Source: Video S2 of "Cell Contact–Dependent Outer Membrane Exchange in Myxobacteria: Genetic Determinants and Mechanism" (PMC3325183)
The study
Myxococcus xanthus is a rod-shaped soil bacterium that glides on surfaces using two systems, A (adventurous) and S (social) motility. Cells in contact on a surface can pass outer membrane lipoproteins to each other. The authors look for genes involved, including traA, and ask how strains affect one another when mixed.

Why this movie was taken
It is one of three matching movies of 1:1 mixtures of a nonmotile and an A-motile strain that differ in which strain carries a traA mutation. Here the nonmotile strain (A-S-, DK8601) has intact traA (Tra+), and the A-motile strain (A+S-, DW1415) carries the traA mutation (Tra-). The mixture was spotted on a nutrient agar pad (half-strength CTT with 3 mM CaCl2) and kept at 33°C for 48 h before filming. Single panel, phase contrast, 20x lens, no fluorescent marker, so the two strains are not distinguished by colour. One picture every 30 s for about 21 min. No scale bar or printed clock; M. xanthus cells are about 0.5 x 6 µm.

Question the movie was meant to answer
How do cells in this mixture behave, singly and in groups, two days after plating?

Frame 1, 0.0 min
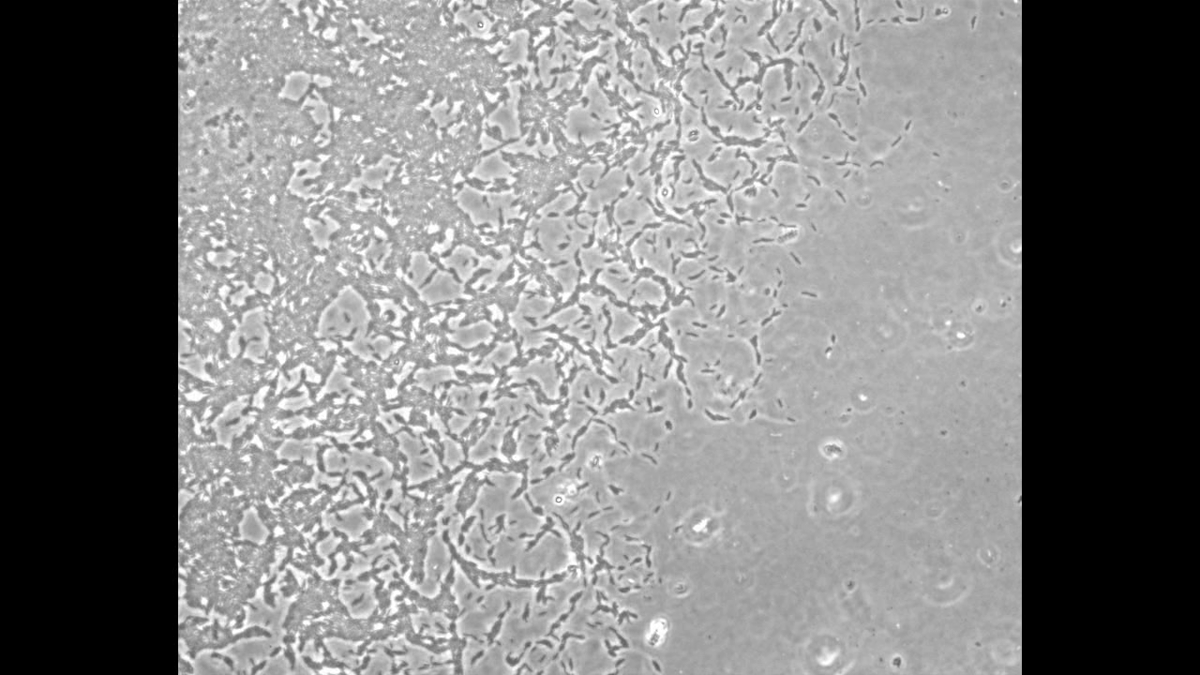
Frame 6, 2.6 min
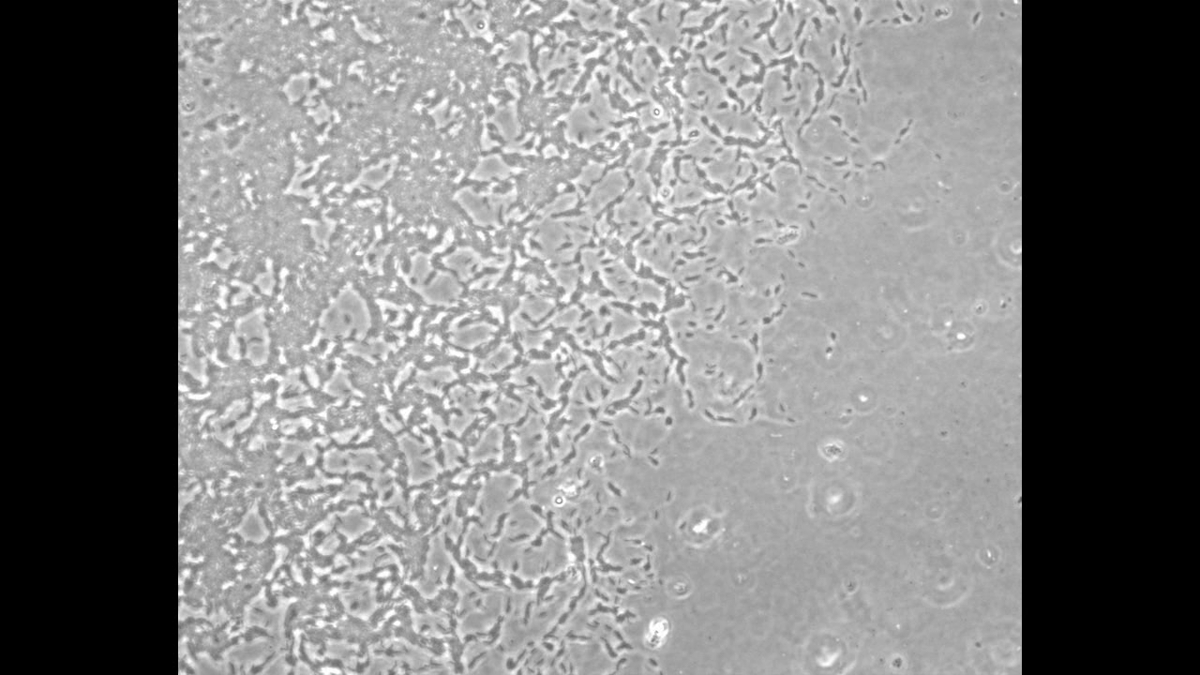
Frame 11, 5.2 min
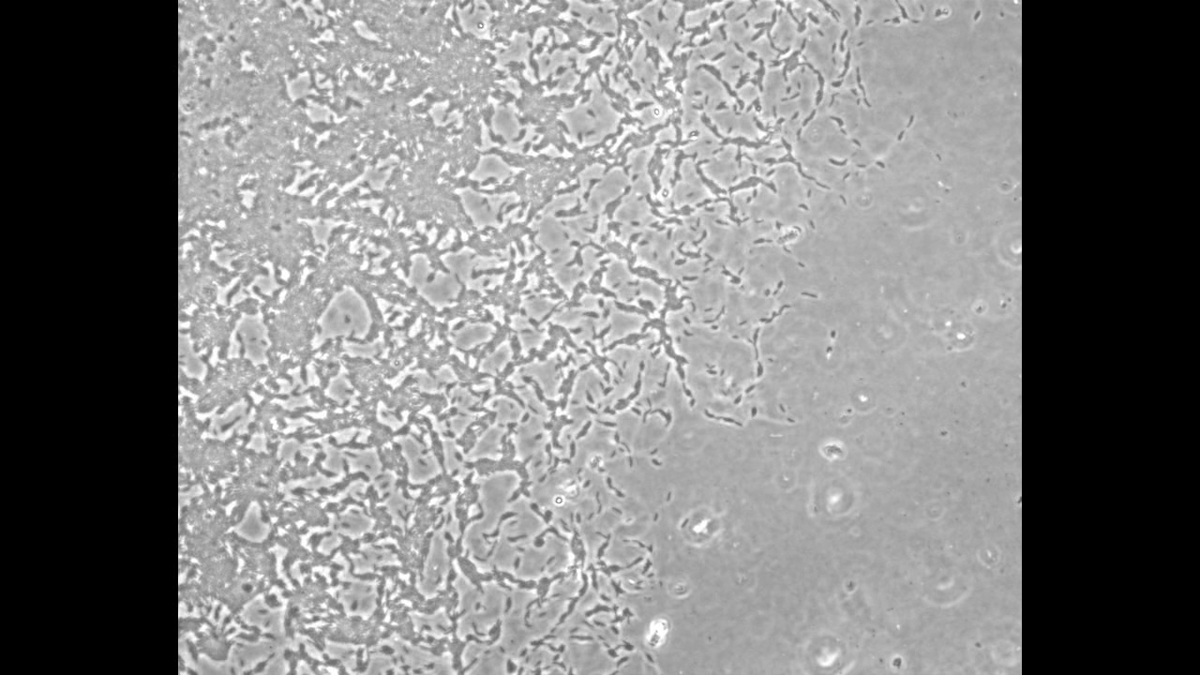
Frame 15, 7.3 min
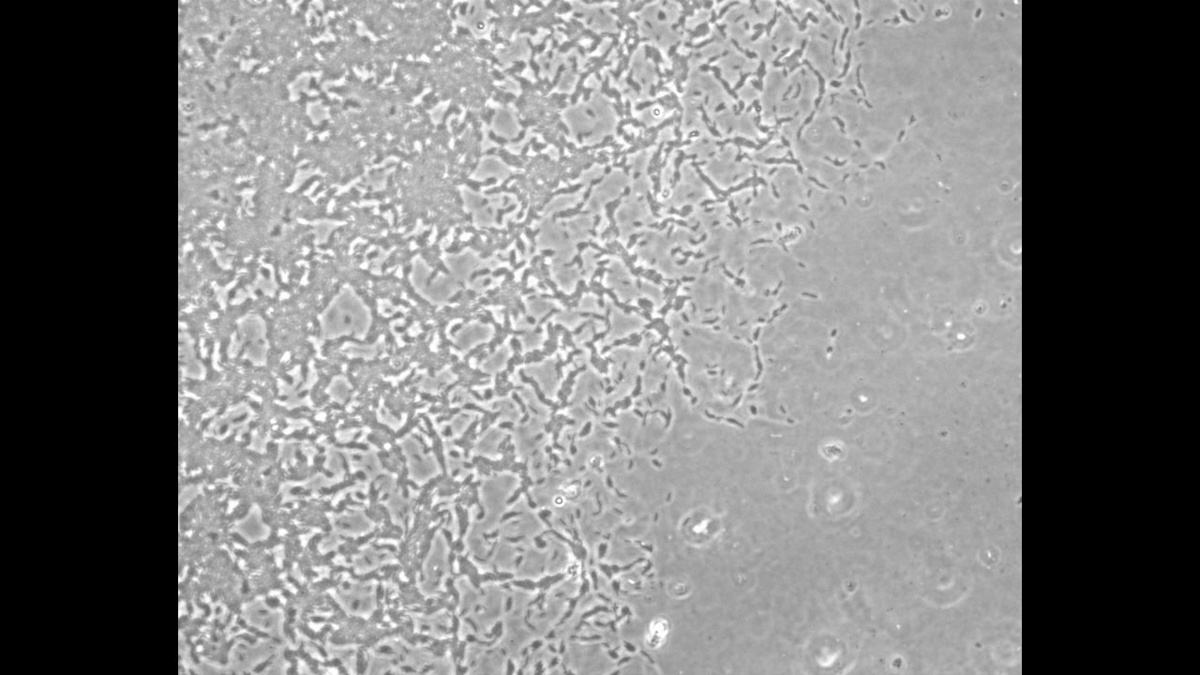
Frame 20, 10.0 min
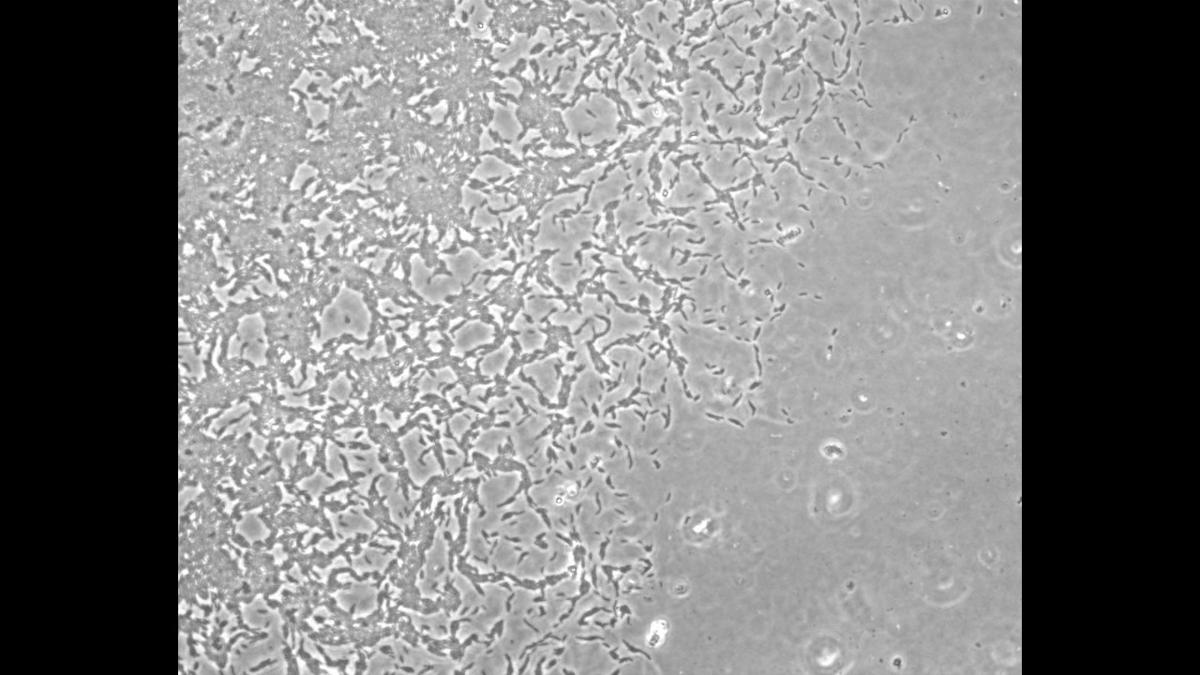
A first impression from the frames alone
Loss of TraA from only the motile partner is enough to go with sustained motility. From the notes: about 58% of covered area stays covered over 5 min here, about 52% in the reverse mixture and about 86% where both strains are Tra+. Established in other work: exchange needs TraA in both partners. Inference: the restraint on motile cells is contact-dependent and needs both sides, so it is not explained by crowding or a diffusible signal alone. What is transferred, and whether motile cells are stopped by gaining something or losing something, is open. One movie per mixture and a sparser double Tra+ field limit this.

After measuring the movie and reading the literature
Motile cells lacking TraA escape the nonmotile brake
In one movie per mixture, groups of gliding bacteria mixed with nonmotile cells for two days keep moving if either partner lacks the contact protein TraA and stay fixed if both have it; the source paper says this, and later work in related strains traced such stopping to a toxin passed on contact.

Gliding Myxococcus cells stop moving in groups when mixed for two days with nonmotile relatives, provided both strains make TraA, the surface protein that lets touching cells swap outer membrane. The first reader saw that removing TraA from the motile partner alone was enough to keep cells moving. That is correct, and the source paper says so.

What is missing comes first. There is one movie per mixture, without strain labels, complementation, or either motile strain filmed alone. The movies show that behaviour goes with genotype; the cause rests on other experiments.

The movies first had to be made comparable. S1, with both partners Tra+, holds each picture about three times, so I took every third frame. About 51% of covered area is still covered after ten pictures in S2, 47% in S3 and 82% in S1. The reader's fair worry was that S1 is sparser. In tiles of matched coverage, corrected for chance, all 29 S1 tiles scored 0.68 or more and all 185 tiles of S2 and S3 scored 0.56 or less; at the loosest threshold the ranges overlap a little. Density does not explain the arrest of groups, though the part of the colony filmed is unmatched.

Isolated rods tell a weaker story. Fewer are displaced in S1 after ten minutes (23%, against 61% and 44%), yet the fractions wholly gone are alike (17, 22 and 14%), and at one picture S1 has slightly more movement. So the claim holds for groups; single cells in S1 are only partly stopped, as the paper also says.

The interpretation holds. The paper reports relief with traA lost from either strain, the same with traB, no inhibition across a membrane or overlay, and no overt motility defect in traA mutants. Figure 7 shows the colonies.

The reader asked whether motile cells gain or lose something. In related strains they gain a toxin, SitA1, passed by outer membrane exchange; deleting it in nonmotile cells, or giving motile cells its immunity gene, ends inhibition, and poisoned cells become filaments and lyse. That this applies to the pair filmed is inference.

One by-product: 33 of 72 isolated rods in S1 exceed 25 pixels, against 1 of 52 in S2 and S3 together. This fits filamentation, but chains and strain identity are untested, and filamentation by SitA is published.

The finding is real, correctly read, stated in the source paper and largely explained since. Its interest as a discovery is low.

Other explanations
1. DENSITY OR FIELD CHOICE. S1 is sparser and shows the spot edge. Against: the gap stays at equal local coverage. Region filmed and local strain ratio remain unmatched. About 4% as main cause; may change the size.
2. HELD FRAMES IN S1. Real, removed by taking every third frame; arrest remains. Under 1%.
3. traA MUTANT INTRINSICALLY MORE MOTILE. Against: no overt motility defect in traA mutants, and S3, with a Tra+ motile strain, has equal turnover at matched density. For: Figure 7 shows more spreading in C than B. A single-strain movie is missing. About 2%.
4. DIFFUSIBLE SIGNAL. Against: membrane and overlay separation abolish inhibition. Under 2%.
5. NON-TOXIC PHYSIOLOGICAL SIGNAL (the 2012 idea), or loss of a motility part. For: the one-day delay. Against: sitA1/sitI1 genetics and cited cell death in related strains. About 15% as main cause here.
6. TraA ADHESION GLUING CELLS. For: TraAB overexpression makes cells stick; arrest is strongest in groups. Against: sitA1 loss alone ends inhibition in the 2017 strains. About 3%.

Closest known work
NEAREST: PMC3325183 (source, opened): same mixtures, movies and conclusion. Left as new: only the density-matched number and the rod lengths in S1.
PMC5562445 (Vassallo 2017, opened): nonmotile ancestral cells stop DK1622 but not DK1622 delta-traA, the S2 design in a fully motile strain; identifies SitA1, reports filaments and lysis. Differs in strains and uses colony edges and cell counts; it cites Dey 2016 (not opened) for death of the motile strain.
PMC3820747 (Pathak 2013, opened): a nonmotile traA-DK1622 strain blocks motile DK1622; delta-traA or other-group alleles do not. TraA is changed on the nonmotile side, partner A+S+.
PMC12288465 (2025 review, opened): summarises SitA delivery.
PMC12077131 (opened): other toxin-immunity systems; not close.
PMC6880969, PMC8546572 (not opened; abstracts).

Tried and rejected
Raw whole-field persistence was not enough because S1 is sparser; replaced by chance-corrected persistence in coverage bins, three thresholds and a tile bootstrap. Treating S1's 128 frames as 30-s pictures was rejected. A difference between S2 and S3 was not found at matched density, so Figure 7's greater spread in C than B is not visible as turnover. Isolated-rod displacement gave a mixed result: fewer displaced in S1, but equal fractions wholly gone, and small samples in S2 and S3 with repeat sightings. Higher magnification as the cause of long rods was judged unlikely because widths match, though width is near the optical limit. A length count including crowded areas picked up pieces of rafts and was repeated in sparse areas.

